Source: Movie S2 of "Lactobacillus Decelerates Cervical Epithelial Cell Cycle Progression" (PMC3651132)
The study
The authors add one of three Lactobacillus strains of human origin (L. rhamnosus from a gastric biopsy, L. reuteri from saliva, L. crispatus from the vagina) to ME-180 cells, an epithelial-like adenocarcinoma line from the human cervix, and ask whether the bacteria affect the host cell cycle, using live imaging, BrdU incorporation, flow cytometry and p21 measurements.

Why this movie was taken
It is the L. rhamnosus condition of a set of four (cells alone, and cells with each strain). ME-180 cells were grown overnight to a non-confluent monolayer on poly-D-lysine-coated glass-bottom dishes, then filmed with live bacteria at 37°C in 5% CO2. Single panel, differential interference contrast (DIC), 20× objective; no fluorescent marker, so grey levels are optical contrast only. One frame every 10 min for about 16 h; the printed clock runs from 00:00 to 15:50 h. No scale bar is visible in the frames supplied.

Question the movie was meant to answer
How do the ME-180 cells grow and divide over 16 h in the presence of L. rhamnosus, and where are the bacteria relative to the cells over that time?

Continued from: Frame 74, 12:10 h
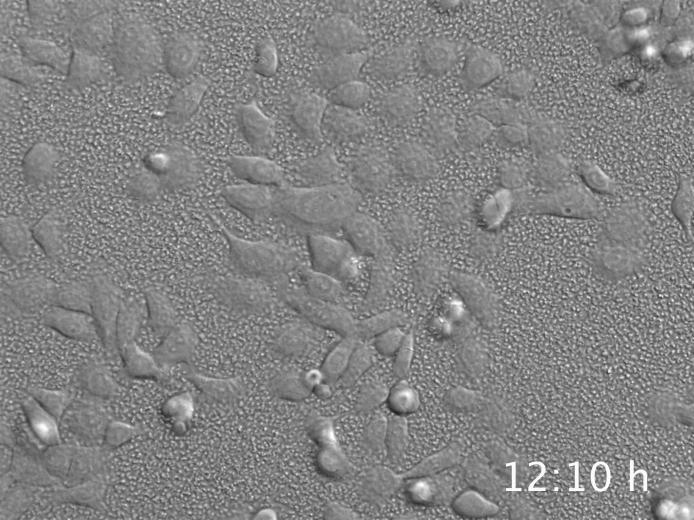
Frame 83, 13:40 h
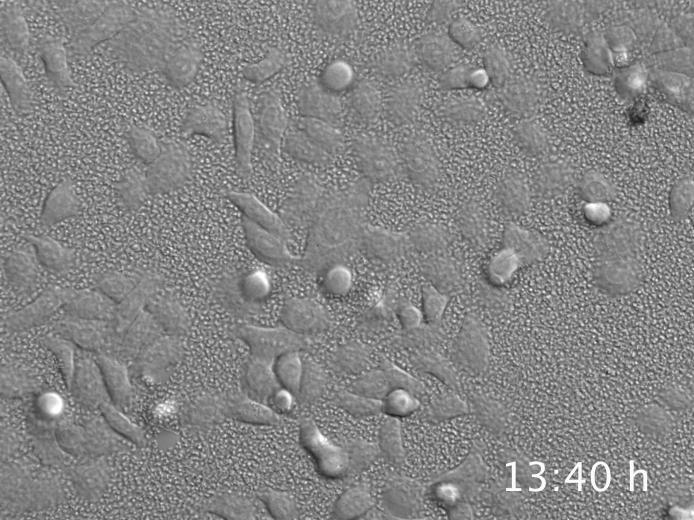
ME-180 cells are still cycling at 13:40, with *L. rhamnosus* dense around them. In the upper right group, a flat cell becomes a sphere by 12:30 and two bodies by 13:00; one daughter has apparently spread by 13:40 while the other stays compact, so re-adhesion after cytokinesis can be uneven. I was too pessimistic about the lobed bodies right of the gap: they smooth into two separate cells by 13:00 and one turns angular by 13:40, so a division with prolonged blebbing now looks likelier than failure or death. At the right, a flat cell rounds by 13:00 and is bilobed at 13:30, probably starting cleavage.

The smooth cell beside the granular wedge rounds within 10 min, by 13:20, leaving that debris behind. It is a new mitosis candidate, as are the sphere to its left, round since 12:40, and another near the top.

At lower left, the spiky remnant breaks into granular material by 12:50, probably death. It first extrudes a bulge that becomes a smooth disc where bacteria lay, probably a swollen bleb. Elsewhere, a low-island cell spreads over bacteria at about 12:40 and bares smooth glass as it retracts by 13:10, so spreading cells probably push rods aside. The right-margin ball remains undivided.

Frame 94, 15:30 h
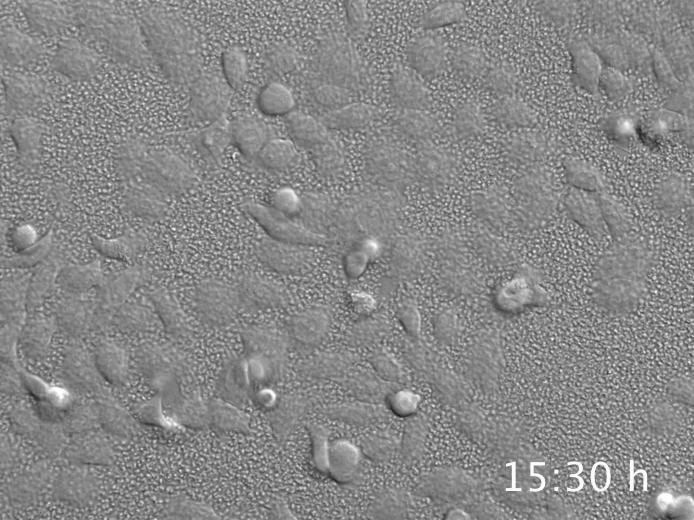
ME-180 cells are still dividing after 15 h in a dense *L. rhamnosus* carpet, though their time spent rounded varies. The sphere near the top splits by 14:00, and its daughters flatten by 14:40. The bilobed cell at the right also divides: one daughter spreads by 14:00, while its sister stays rough and compact until 14:20 before flattening by 14:40. The cell beside the granular debris instead stays round from 13:20 to 14:40 before becoming two bodies by 14:50, both still compact at 15:30. Slow chromosome alignment could prolong rounding, but one cell cannot implicate the bacteria. Its left neighbour loses about a third of its diameter by 14:00 as low material spreads beneath it, then flattens by 14:20; a division with a hidden sister is possible but unproven.

At lower left, a sphere becomes bilobed by 14:00; one part tapers while the other stays bright, fitting division with uneven re-adhesion. One spindle cell above the island rounds by 14:50, another cell at far left by 15:00 and another near the top by 15:30: new mitosis candidates. The two-lobed body low in the island becomes a round cell hugged by a flat one, so it was probably two overlapping cells.

A cell contacts the lower-left debris by 14:40, possibly clearing it. The right-margin ball remains undivided. Bacteria lie mainly between cells, although the flattest cells' faint texture could hide some.

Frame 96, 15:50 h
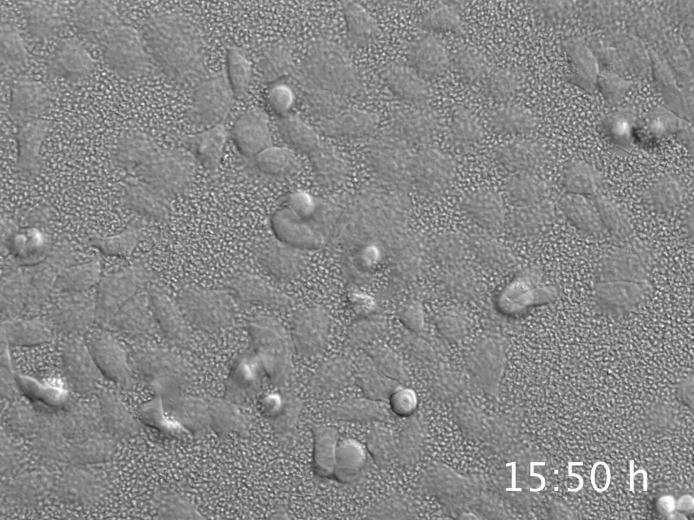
ME-180 cells are still dividing at the end of the film, so nearly 16 h with *L. rhamnosus* has not abolished mitosis here. The far-left cell, rounded by 15:00, becomes two bright bodies by 15:50. That fits cytokinesis about 50 min after rounding, though its daughters have not spread. The cell near the top tightens from a broad dome into a compact sphere, so it is probably in mitosis, but the outcome is unseen. The cell above the island that rounded by 14:50 still shows no clear split after an hour.

The late-splitting cell above the granular debris strengthens its case for division: one body flattens from 15:40 while its partner stays bright, another uneven re-adhesion. At lower left, the bright partner of the tapered cell roughens, which could be blebbing or injury. A boundary sharpening between broad, flat cells at the right is probably a cell contact, since no rounding preceded it in this interval.

Bacteria still fill mainly the gaps between cells. Only comparison with cells alone could show whether they slow cycle entry.

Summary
ME-180 cells crawl, join and leave loose islands, and divide by releasing adhesions, rounding, cleaving and re-spreading. *L. rhamnosus* chains settle onto the open glass within 20 min. They then thicken, probably by growth, into a mesh by 06:10 and a granular lawn by 10:30, after which the lawn's texture changes little on glass that stays open. Meanwhile the host cells repeatedly contract, bleb and recover, so rounding alone proves neither mitosis nor death.

Well-supported divisions begin at about 01:00 (above the island, then upper left) and continue at 02:10–03:30 (upper left), 02:50–03:40 (tight group), 04:10–05:20 and 07:30–08:00 (left edge), 09:20–09:40 (below the island's right margin) and 10:00–10:50 (above the island), with a burst around 10:40–12:10. A right-hand cell divides at 13:30–14:40, and a far-left cell forms two bodies by 15:50. Many daughters flatten within an hour, others slowly. A few cells do badly: a probably multinucleate cell above the island rounds by 06:40 and collapses into fragments from 07:30, and one lower-left cell becomes a spiky remnant by 10:30. By 15:50 broad, low cells cover much more glass, through division, spreading and migration together.

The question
This movie answers it partly. ME-180 cells keep entering and completing mitosis: 01:00–02:00, 09:20–09:40, 10:00–10:50 and 13:30–14:40 show cleavage and re-adhesion, and 15:50 shows a probable late cleavage, so no complete arrest occurs. Round-to-cleavage times range from about 20 to 80 min, with slow cases both early (00:50–02:10) and late (13:20–14:50). The film cannot show whether fewer cells enter the cycle, because it has no untreated cells, S-phase marker or full lineage count. The companion film of cells alone also shows knobbly cells, round cells splitting and a bright ball that never divides, so those features are not specific to bacteria. *L. rhamnosus* lies mainly on glass between cells, already at 02:50 and still at 15:50, without clear build-up on cell bodies. A few bacteria on or under flat cells could be missed in DIC. Secreted or acid effects remain possible but are not measured here.

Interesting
Daughters often re-adhere unevenly: one flattens while its sister stays bright and compact (12:30–13:40, 13:30–14:40, 14:50–15:50). Unequal inheritance of adhesion or cortical tension could explain this, as could injury. I am moderately sure of the pattern, not its cause. Lineage tracking with paxillin and actin reporters, with and without bacteria, would test it.

Host cells seem to clear the glass beneath them. Low in the island, a cell spreads over bacterial lawn at about 12:40 and bares smooth glass when it retracts by 13:10. It may push rods aside or take them up; simple blocking of settling would not explain this spot. I am fairly sure of the clearing there, unsure of mechanism. A similar smooth disc beside the dying lower-left cell is probably a bleb instead. Labelled bacteria imaged by confocal microscopy near the glass would separate these.

Bacterial chains give way to a granular lawn between 02:50 and 10:30. Chains may break into shorter rods as they grow, or tight packing may tilt rods upright or hide chain ends. The texture change is clear; shortening is only probable. Higher-magnification imaging with membrane dye, plus pH and glucose measurements, would test it and show whether acidification tracks host behaviour.

